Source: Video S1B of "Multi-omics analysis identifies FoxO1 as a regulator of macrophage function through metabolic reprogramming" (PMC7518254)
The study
The authors compare mouse bone marrow-derived macrophages lacking the transcription factor FoxO1 (myeloid-specific knockout, FoxO1 mKO) with littermate control macrophages, using expression profiling, metabolic assays and live imaging of macrophages cultured with tumour cells.

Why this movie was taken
It is one of a pair (S1A, S1B) of co-cultures of macrophages with B16-F10 mouse melanoma cells. The caption does not give the genotype; this one is probably the FoxO1 mKO macrophages and S1A the control, but this is unsure. Blue: macrophages, labelled before plating with APC anti-F4/80 antibody. Red: B16-F10 cells expressing mCherry. Macrophages (10,000 per well) adhered overnight in a 96-well plate, then 20,000 tumour cells were added and imaging began. Single panel, confocal high-content imaging, 20x water objective, 37 °C, 5% CO2. The interval is given as 30 min (96 time points) in the methods but 20 min in a figure legend; no clock is printed. Printed scale bar 200 µm.

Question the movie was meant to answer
How do the macrophages and the tumour cells behave in co-culture, and how does the number of tumour cells change over time?

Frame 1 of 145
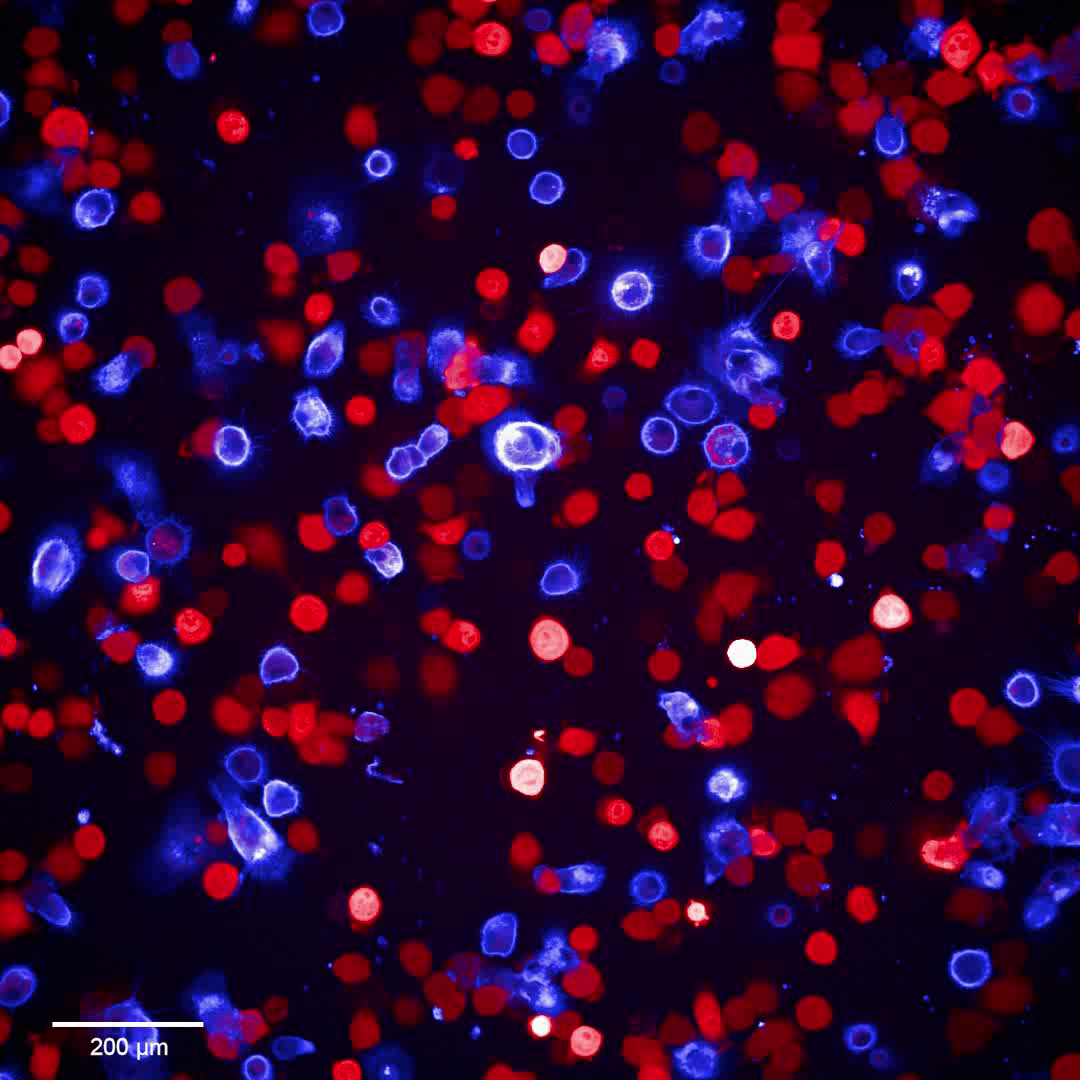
Two cell populations are competing here: phagocytes that can engulf, poison or merely tolerate their neighbours, and melanoma cells that will divide unless checked. Bone marrow-derived macrophages sample other cells through surface receptors. From other work, healthy tumour cells partly resist being eaten through CD47, which engages SIRPα on the macrophage, whereas dying cells expose phosphatidylserine and are cleared readily. The experiment asks whether the macrophages' state, possibly loss of FoxO1 here, shifts the balance between tumour growth and killing.

The co-culture has only just begun. Most B16-F10 cells are still round and unspread, as expected of freshly added cells before they build adhesions, and they outnumber macrophages roughly two to one, matching the plating ratio. Their mCherry level varies widely, probably through unequal expression and differing focal height. Anti-F4/80 outlines many macrophages as membrane rings; some are rounded, while others are elongated or extend fine processes, so they are already adherent but heterogeneous.

Several macrophages touch tumour cells, and a few have mCherry specks within their outline, which could be early uptake or simply overlap in depth. Contact alone is not killing. Because the antibody was applied once, later F4/80 signal will also reflect internalisation and dilution, not just macrophage number.

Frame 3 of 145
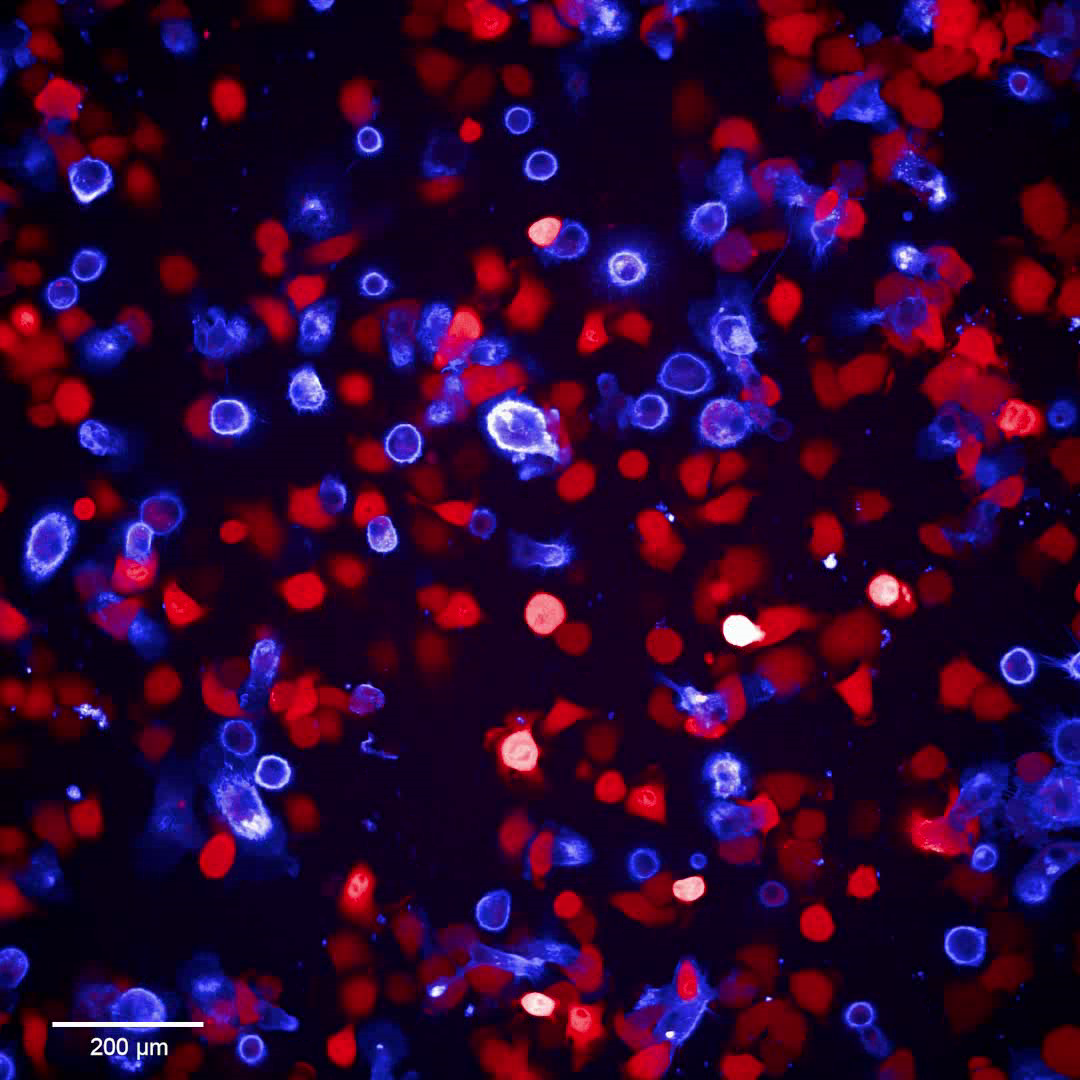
The melanoma cells are now attaching and spreading. Many that were spherical have become angular or tapered, and a few have drawn out pointed ends. This probably reflects integrins engaging the substrate while actin pushes the cell edge outward, so most of these cells look viable rather than injured. Their number shows no obvious change. Only one imaging interval may have passed, because the first two movie frames look identical, and that is too short to judge growth or killing.

The macrophages are remodelling faster than they travel. One rounded cell has stretched toward a melanoma cluster, and another near the lower edge has spread into a branched shape with an mCherry-positive cell inside its outline. That could be early engulfment, but the tumour cell remains large and intact, so the macrophage may simply lie over or around it. Other macrophages stay round beside tumour cells, again without visible damage to their neighbours.

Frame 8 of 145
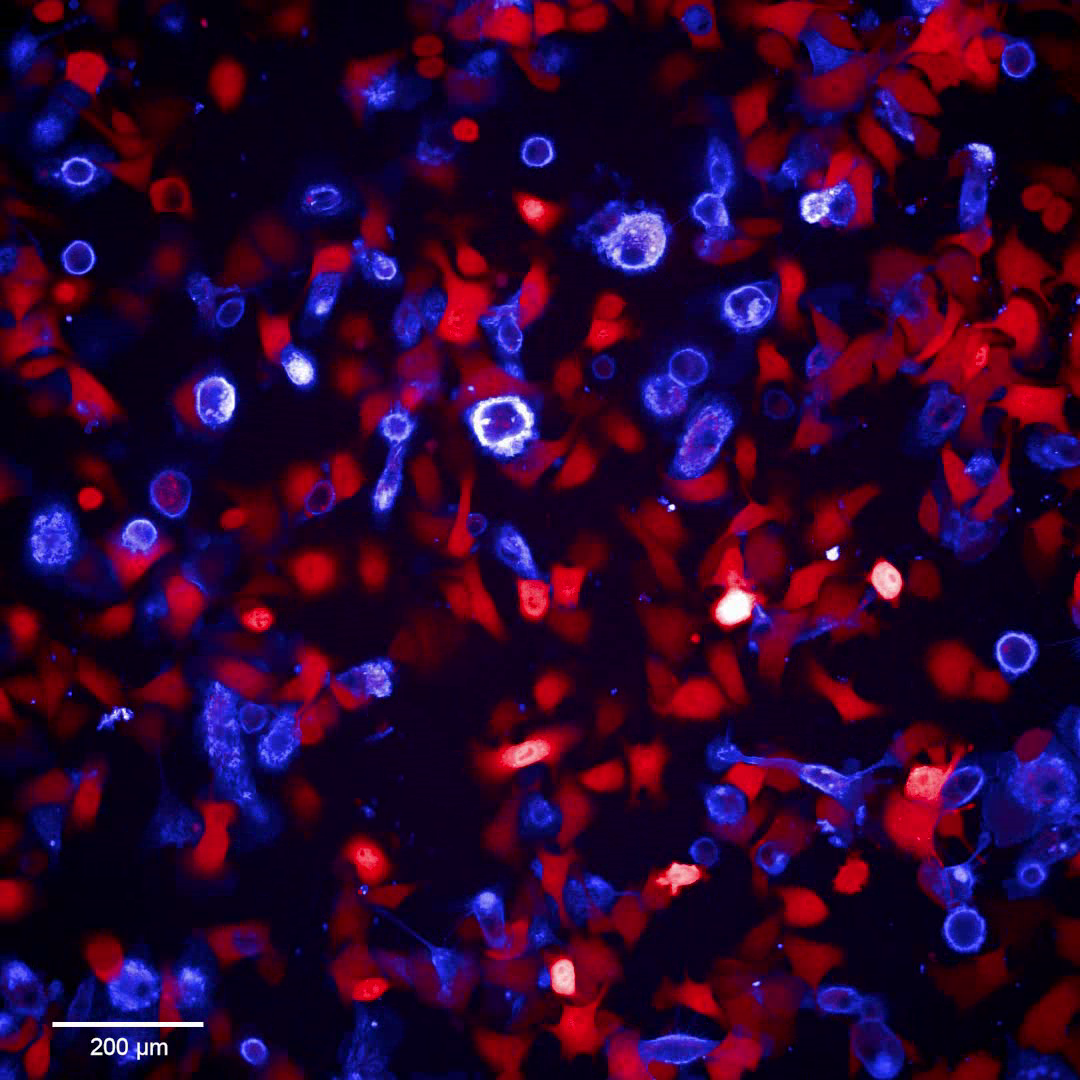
The melanoma cells have moved from attaching to proliferating. One bright, rounded B16-F10 cell below the large central macrophage split into two daughters, which then flattened and became angular side by side. Its roundness was therefore probably mitotic rounding, in which cortical actomyosin tension and weakened adhesion make room for the spindle. Most other tumour cells have spread into polygons and spindles, so they cover more of the field, about 26% against 21% at the start; that alone does not mean there are more of them. Only four imaging intervals have passed, 1.3 to 2 h depending on which interval is right.

The macrophages are active but not visibly killing. One has enlarged and ruffled, and another, toward the lower right, has stretched between tumour cells. A third keeps mCherry specks inside it as it elongates, which favours ingested tumour fragments over chance overlap, though autofluorescence remains possible. The branched macrophage near the lower edge no longer clearly encloses a tumour cell, weakening the earlier engulfment reading.

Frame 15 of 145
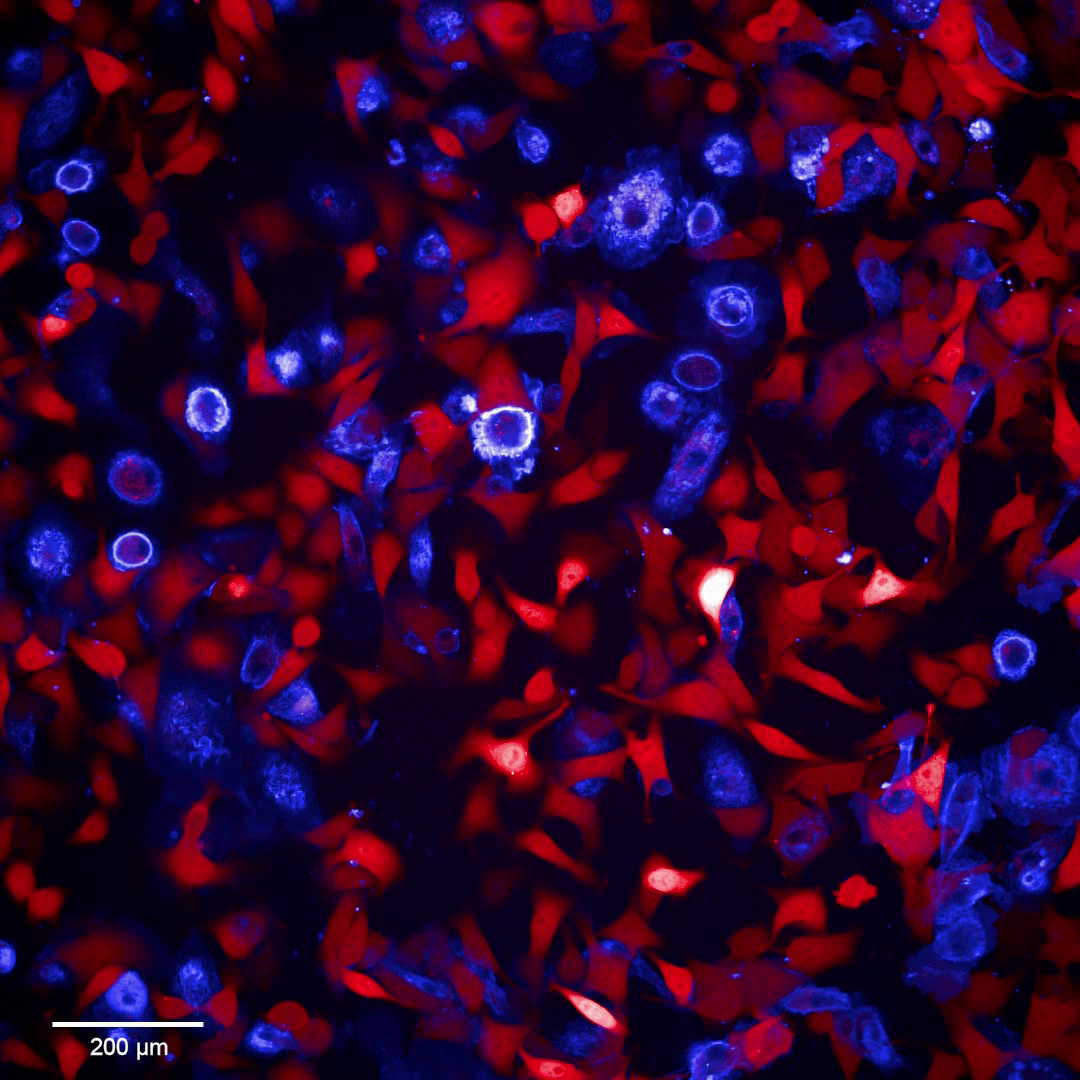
The melanoma cells are completing their shift from attachment to polarised spreading. Many are now spindles or polygons with long tapered ends, which probably reflects actin-driven protrusion and maturing adhesions. They fill more of the gaps, covering about 30% of the field against 26% at frame 8, a gain that spreading alone could give.

The macrophages are probing and spreading without obvious killing. The brightest central one extends a ruffled lobe against a rounded melanoma cell, then upward, then below, while barely moving. Its neighbour keeps its mCherry and later becomes less round, so this contact did not cause visible lysis or uptake. Another macrophage settles lengthwise along the brightest melanoma cell, which elongates and stays intact.

The large macrophage above the centre flattens, its F4/80 changing from a rim towards coarse puncta around a dark, probably nuclear area. Endocytosis of the labelled antibody could explain this, although a changed focal section contributes.

Eight imaging intervals have passed since the start, 2.7 to 4 h.

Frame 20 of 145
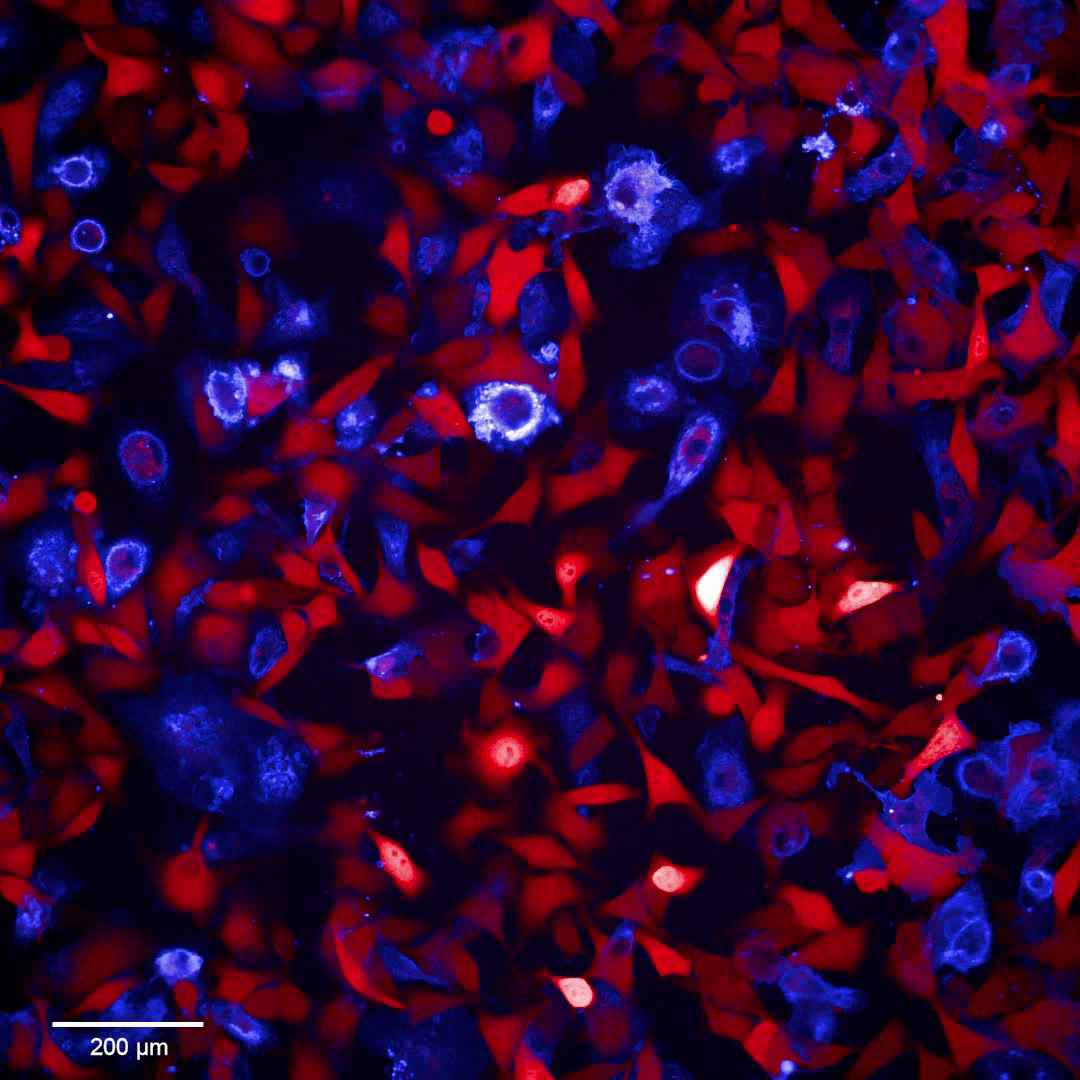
The macrophages are shifting from compact to spread and polarised shapes, while the melanoma layer stays largely intact and covers more of the field. Several F4/80 rims open into ruffled or flattened outlines, probably as Rac-driven actin assembly widens the cell edge. The macrophage with internal mCherry specks narrows into a bright body with a trailing process, as a polarised cell would, and keeps its specks. At the lower left, separate F4/80 clusters now lie within one broad, faint sheet; this may be extreme flattening, overlapping neighbours or fusion, since no membrane merger is resolved.

Contacts remain non-destructive so far. Two ruffled macrophages now flank a melanoma cell at the left, which keeps its mCherry, and the macrophage beside the brightest melanoma cell extends past it without damage. One bright melanoma cell below the centre stays domed above a thin, out-of-focus skirt with fine processes. A nucleus with a dark nucleolus is visible in it, so it is in interphase rather than entering mitosis, and it is still attached. I see no convincing engulfment or fall in tumour number.

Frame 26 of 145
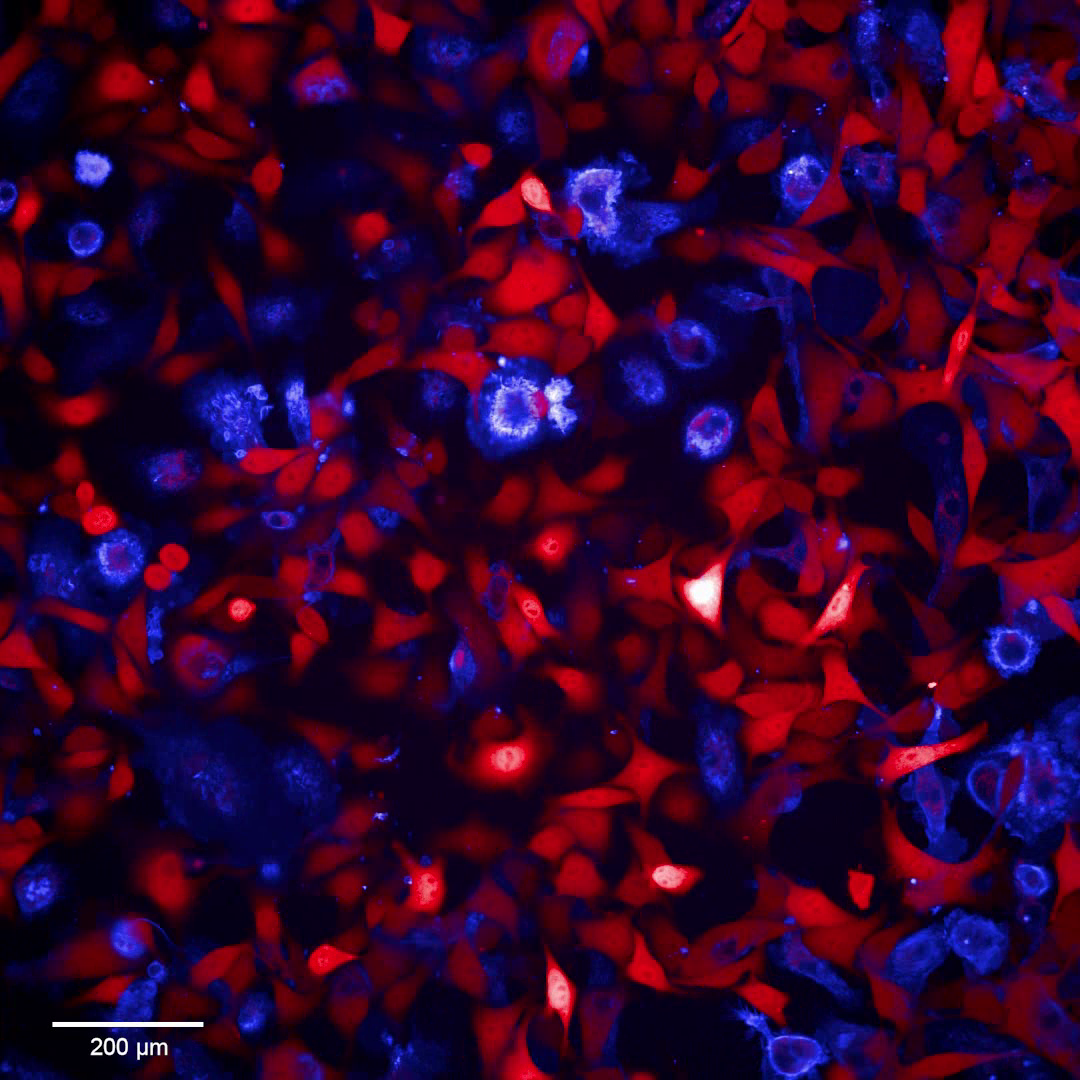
The melanoma cells keep proliferating while the macrophages shift from holding contacts to releasing and re-forming them. Near the left edge, a rounded B16-F10 cell gives way within one time point to two small round cells side by side, best explained by a division just completed. The domed cell below the centre is still single with its nucleolus visible, so it is probably a thick interphase cell that has not flattened; slow adhesion or arrest could explain this.

The brightest central macrophage gives the best engulfment candidate yet: its ruffles first extend down and sideways, then a strongly F4/80-positive lobe closes around a small mCherry-positive body at its flank. This resembles a phagocytic cup, in which actin pushes membrane around a target, but the target's origin and full enclosure are unresolved.

The polarised macrophage retracts its tail and rounds up, keeping its specks, consistent with slow digestion. The brightest melanoma cell survives its macrophage's departure. Smooth-edged gaps bordered by tumour cells probably hold very flat macrophages, so they need not mean killing.

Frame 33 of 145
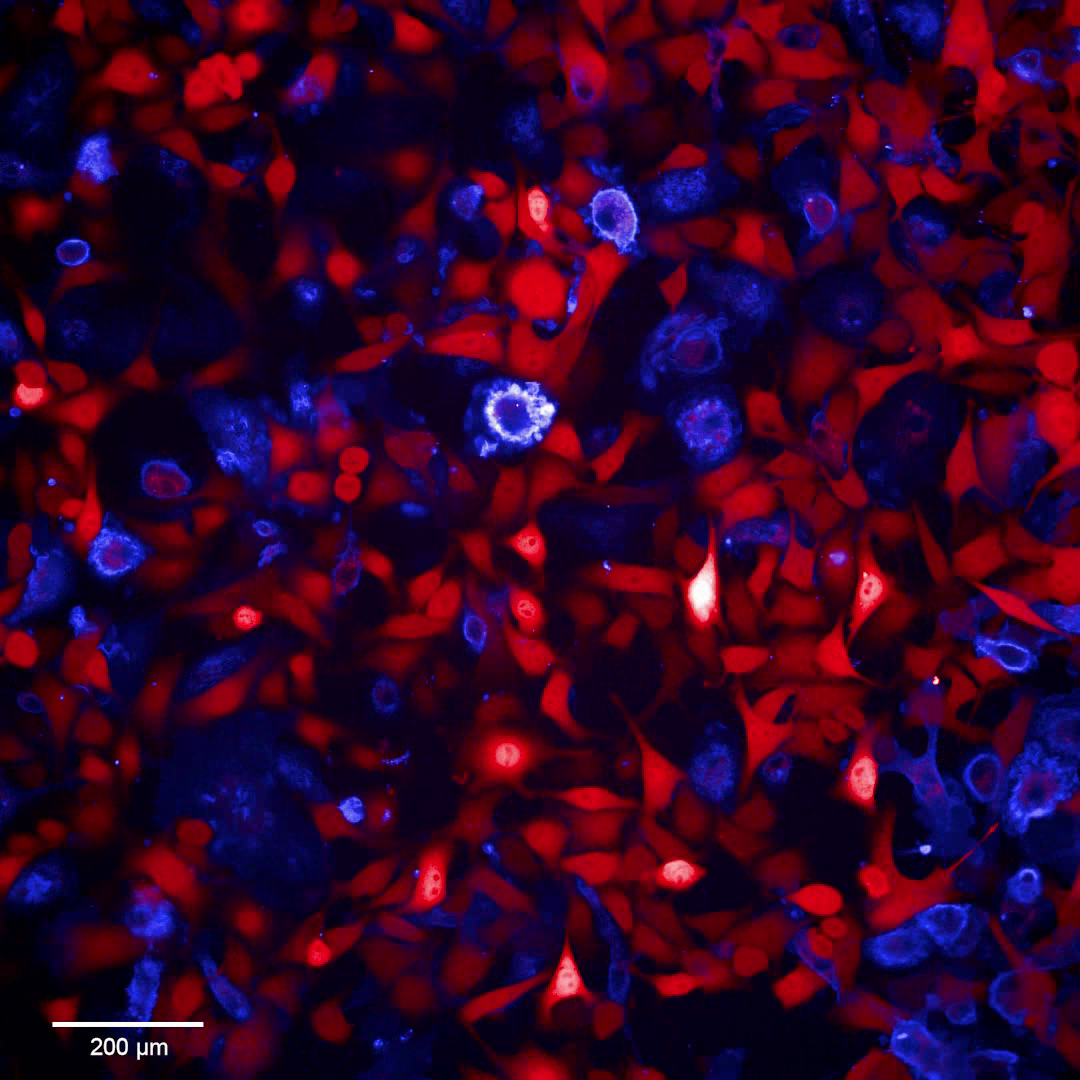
The macrophages are continuing to spread and probe, while the melanoma layer survives contact and still divides. The brightest central macrophage weakens my phagocytic-cup reading: its flank lobe closes up, but the small mCherry-positive body disappears from view without reappearing inside. mCherry tolerates acid well, so digestion within one or two time points is unlikely; release or a move out of focus fits better. It then presses a lobe against another rounded tumour cell and withdraws, with no visible uptake.

The macrophage carrying mCherry specks re-spreads from its compact form and keeps them, consistent with slow degradation. The elongated macrophage at the right flattens into a broad, faint sheet bordered by tumour cells, supporting the view that such gaps contain spread macrophages.

Left of centre, two small round melanoma cells now sit together, probably new daughters. A lobed, rounded group near the upper left could be dividing or blebbing in early death. The rounded cell below the centre remains single, and tumour density shows no clear fall.

